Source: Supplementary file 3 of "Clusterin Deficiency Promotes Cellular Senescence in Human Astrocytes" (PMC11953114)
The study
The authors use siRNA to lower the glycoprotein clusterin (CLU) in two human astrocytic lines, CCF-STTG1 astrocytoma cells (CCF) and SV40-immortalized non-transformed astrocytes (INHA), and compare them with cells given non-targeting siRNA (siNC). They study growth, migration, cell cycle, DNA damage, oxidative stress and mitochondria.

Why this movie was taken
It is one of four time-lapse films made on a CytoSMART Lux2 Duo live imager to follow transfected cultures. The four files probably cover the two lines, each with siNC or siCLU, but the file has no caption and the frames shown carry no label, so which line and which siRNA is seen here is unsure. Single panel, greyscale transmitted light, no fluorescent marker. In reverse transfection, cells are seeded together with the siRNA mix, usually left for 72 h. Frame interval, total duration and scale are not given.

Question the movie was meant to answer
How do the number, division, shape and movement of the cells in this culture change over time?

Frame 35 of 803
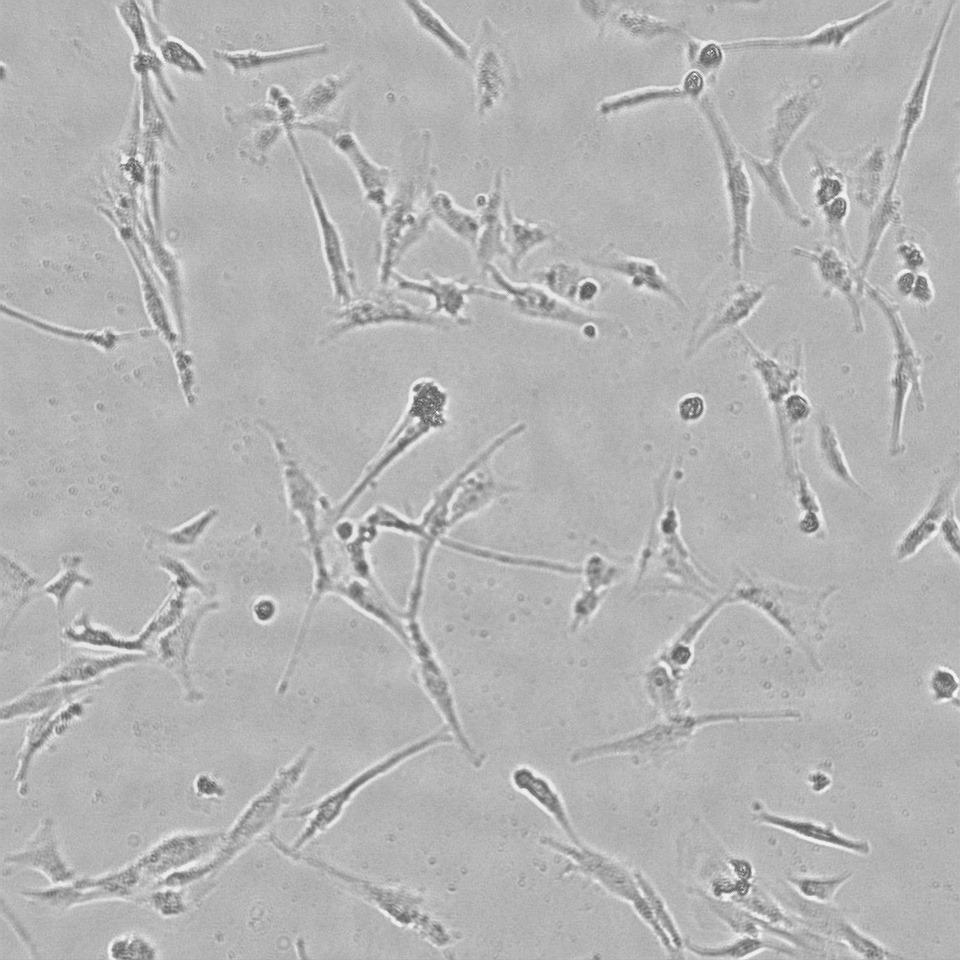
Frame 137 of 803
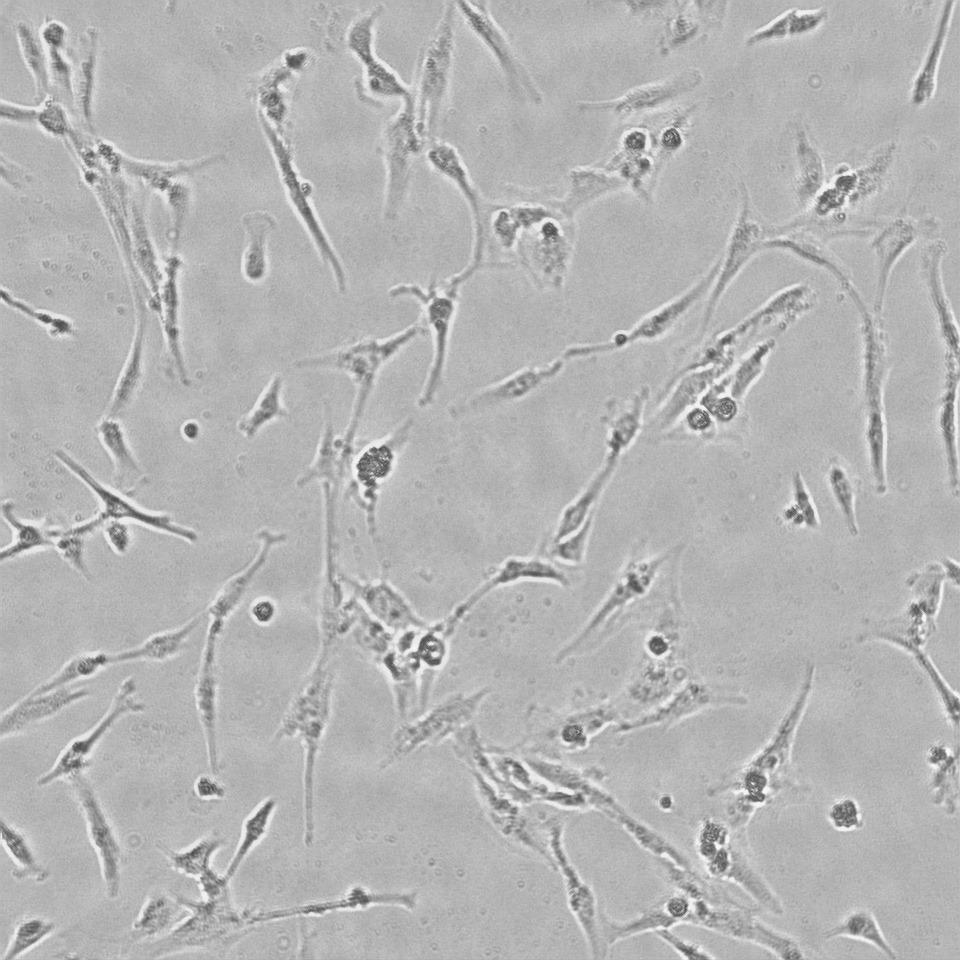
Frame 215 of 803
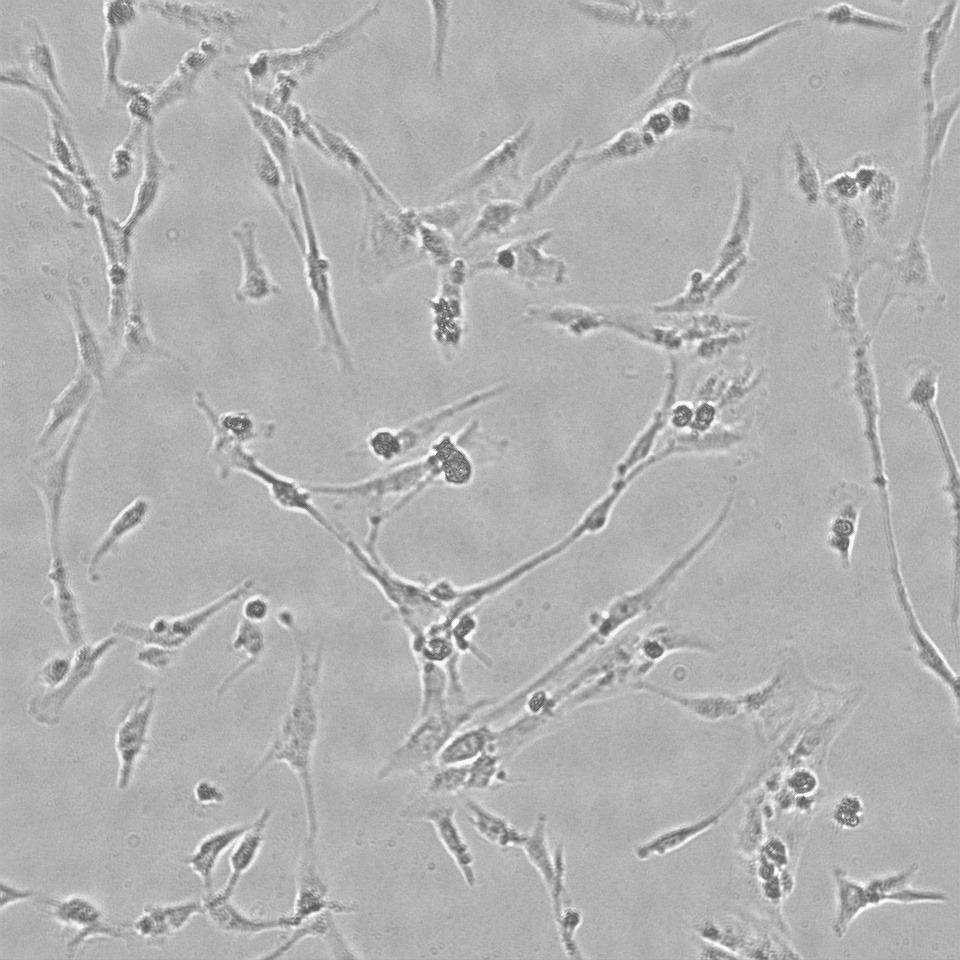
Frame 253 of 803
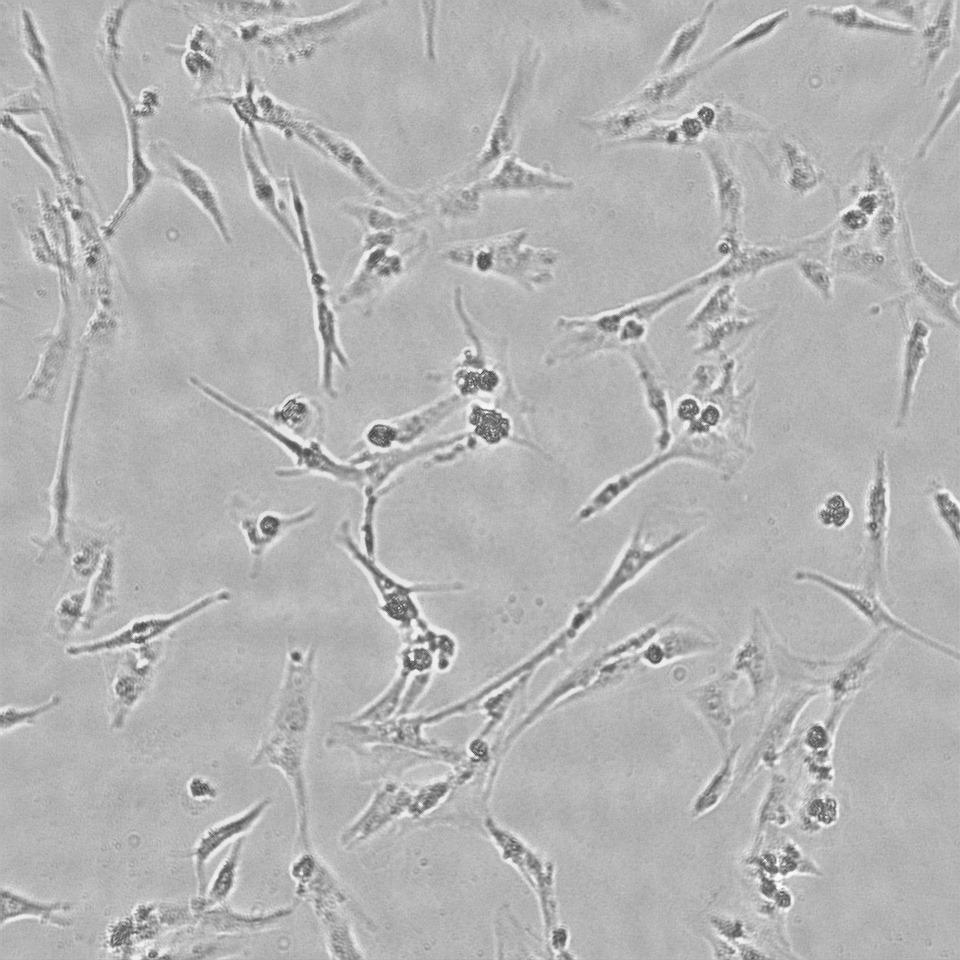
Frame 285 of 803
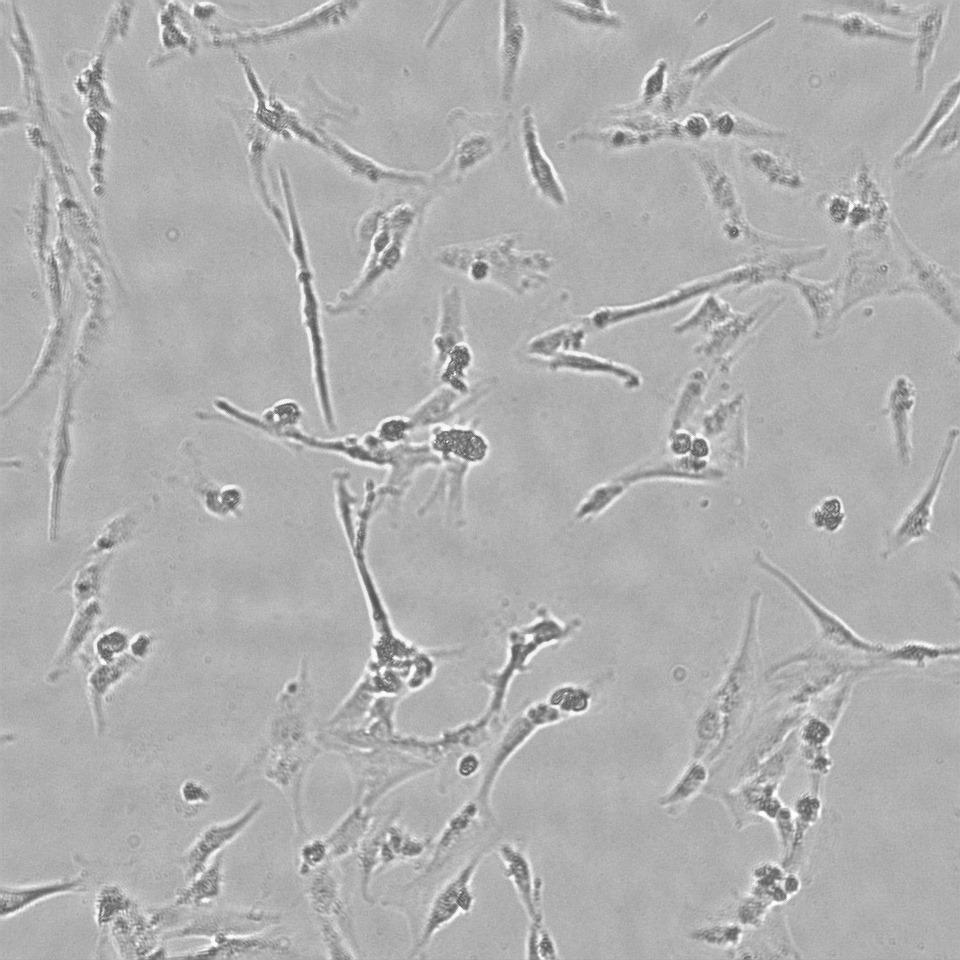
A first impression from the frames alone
One granular mass can apparently be followed from frame 35 to the end, intact and always on a living carrier. The frames show a coarse granular mass at the tip of a stalked cell at frames 35 to 69. It is traceable through 137, 161, 207, 253, 301, 369, 471 and 573 to 803 with little loss of size or texture. Notes 5 and 6 linked the travelling clump to the cell that died at 177 to 179, but the sheets suggest otherwise: two clumps meet at 253, the debris of that death stays above the hub, and the older mass is the traveller. If so, the cargo is not digested over almost the whole film, and its carrier shows no division that I can see. Either it is adhering debris that astrocytic cells cannot degrade, or the mass is the cell's own body, foamy, vacuolated or persistently blebbing. Clusterin affects debris handling in other work, so failed clearance is relevant, but the siRNA here is unknown.

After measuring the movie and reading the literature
A clump, probably dead cells, outlasts its carriers
One dark, grainy clump, most likely the remains of dead cells, can be followed through almost the whole film while living cells hold, drag and leave it, with no measurable fall in its visible area; one similar object in each of two other films also lasted.

Cultured astrocytes are known to gather dead cells and digest them poorly. The question was whether one granular mass in this film is a single object, and what it is. First the limits: there is no nuclear, membrane or acidity marker, no digested clump served as a positive control, and the four objects followed in three films were picked because they last. Failed digestion and any cause are therefore untested.

One mass of one is continuous. The film breaks between frames 31 and 33, where the fields are unrelated, so its origin is not recorded. From 33 to 803 it can be followed in short steps, with a waypoint-guided mask in 381 of 386 frames. The doubtful stretch is clear: a neighbour rounds up at 173-177, is a clump at 181, is picked up by a living cell, meets the older mass at about 251-265 and parts from it. The older mass travels on. The first reader's correction is right.

Two parts of the note are too strong. The mass is not intact in form: it lobes, constricts at 165-189 and opens into coarse grains after 611. Nor is it always on one living carrier: a cell draws away at about 75-187, another comes under it by 209, a small cell bears it from 285 to about 520, and later no clear carrier is visible.

Its projected area shows no large loss: median 1284 px before and 1497 px after a focus change near 311. Inside both windows it drifts down, by 3% and 6%, so slow digestion remains possible.

I judge it to be an aggregate of dead-cell material, about 80% likely. At 485-521 a nucleus-like body lies beside it on the carrier, and it looks like the debris of the one watched death. Against this, processes seem to leave the mass itself at 35-69, and no separate nucleus is seen at 305-319.

Nothing ties it to clusterin. One clump in MOESM4, probably this film's control, lasts from 381 to 807. One corpse in MOESM2 lasts from 101 to 989, lying free to about 401 and later dragged. MOESM1 was not tracked. No film is labelled.

The parts of the source paper read, with Figures 1 and 2 and the supplement texts, do not discuss debris; Figures 3 and 4 are ROS and mitochondrial assays by caption and were not opened. The biology is published: mouse astrocytes collect and store corpses for at least three days (PMC3312890), and human iPSC-derived astrocytes leave dead neurons undegraded from day 3 to day 7 (PMC10276914). What is left as new is one dragged clump that changes carriers.

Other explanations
(a) The mass is the carrier's own foamy, vacuolated or blebbing body: about 12%. For: processes leave directly from it at 35-69 and 305-331 with no nucleus visible. Against: separate nucleus-like body at 485-521, a cell leaves it behind at 75-187, no clear carrier after about 620.
(b) Inert aggregate, e.g. lipid or transfection precipitate: about 6%. For: lasting, coarse and refractile late on; RNAiMAX was used. Against: texture alike by eye to debris of a watched death.
(c) Identity swap or full replacement within 33-803: about 2%. Excluded at 215-285 by close-step frames; exchange of pieces is possible.
Separate from these identities: (d) slow digestion hidden by area cannot be excluded (slopes -3% and -6%; no positive control). (e) Failed clearance caused by clusterin loss: under 5% on these data; films unlabelled and similar objects last in two others.

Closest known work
PMC3312890 (opened in passages), the nearest: mouse neural-stem-cell-derived astrocytes gather dead cells with their processes and engulf whole corpses; the material is stored rather than degraded, with no pHrodo signal and intact nuclei at 3 days. Same: corpses gathered and kept. Differs: non-migrating mouse astrocytes with labelled cargo; here human lines, unlabelled, cargo dragged by moving cells. It also reports that smaller debris is degraded.
PMC10276914 (opened in passages): human iPSC-derived astrocytes fed dead neurons; number of condensed nuclei unchanged from day 3 to day 7, ingested tau passed between cells. Differs: neuronal cargo and tau.
PMC9809017 (abstract only): iPSC astrocytes store amyloid-beta.
The one search on clusterin and debris clearance returned no astrocyte clusterin-knockdown result.
Left as new: only that one large clump in a human astrocytic line is dragged and changes carriers over a long film, n = 1.

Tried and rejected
Two automatic trackers without dense waypoints: one gave no output, the other lost the mass early and drifted to another structure; neither is used. Waypoint-guided segmentation replaced them; masks with a touching process (before 77, about 270, 591-680, 735) are why slopes use only frames from 77 and areas below 1900 px, a cut that also limits any growth signal. The area of the watched-death clump (1400, 1934, 2005 px by thirds) is rejected as a measure because its mask takes in the carrier and another body. Swap at 253: rejected. Own-body reading: disfavoured by 485-521. Origin before frame 33 cannot be traced. No shrinking clump was found as a positive control.

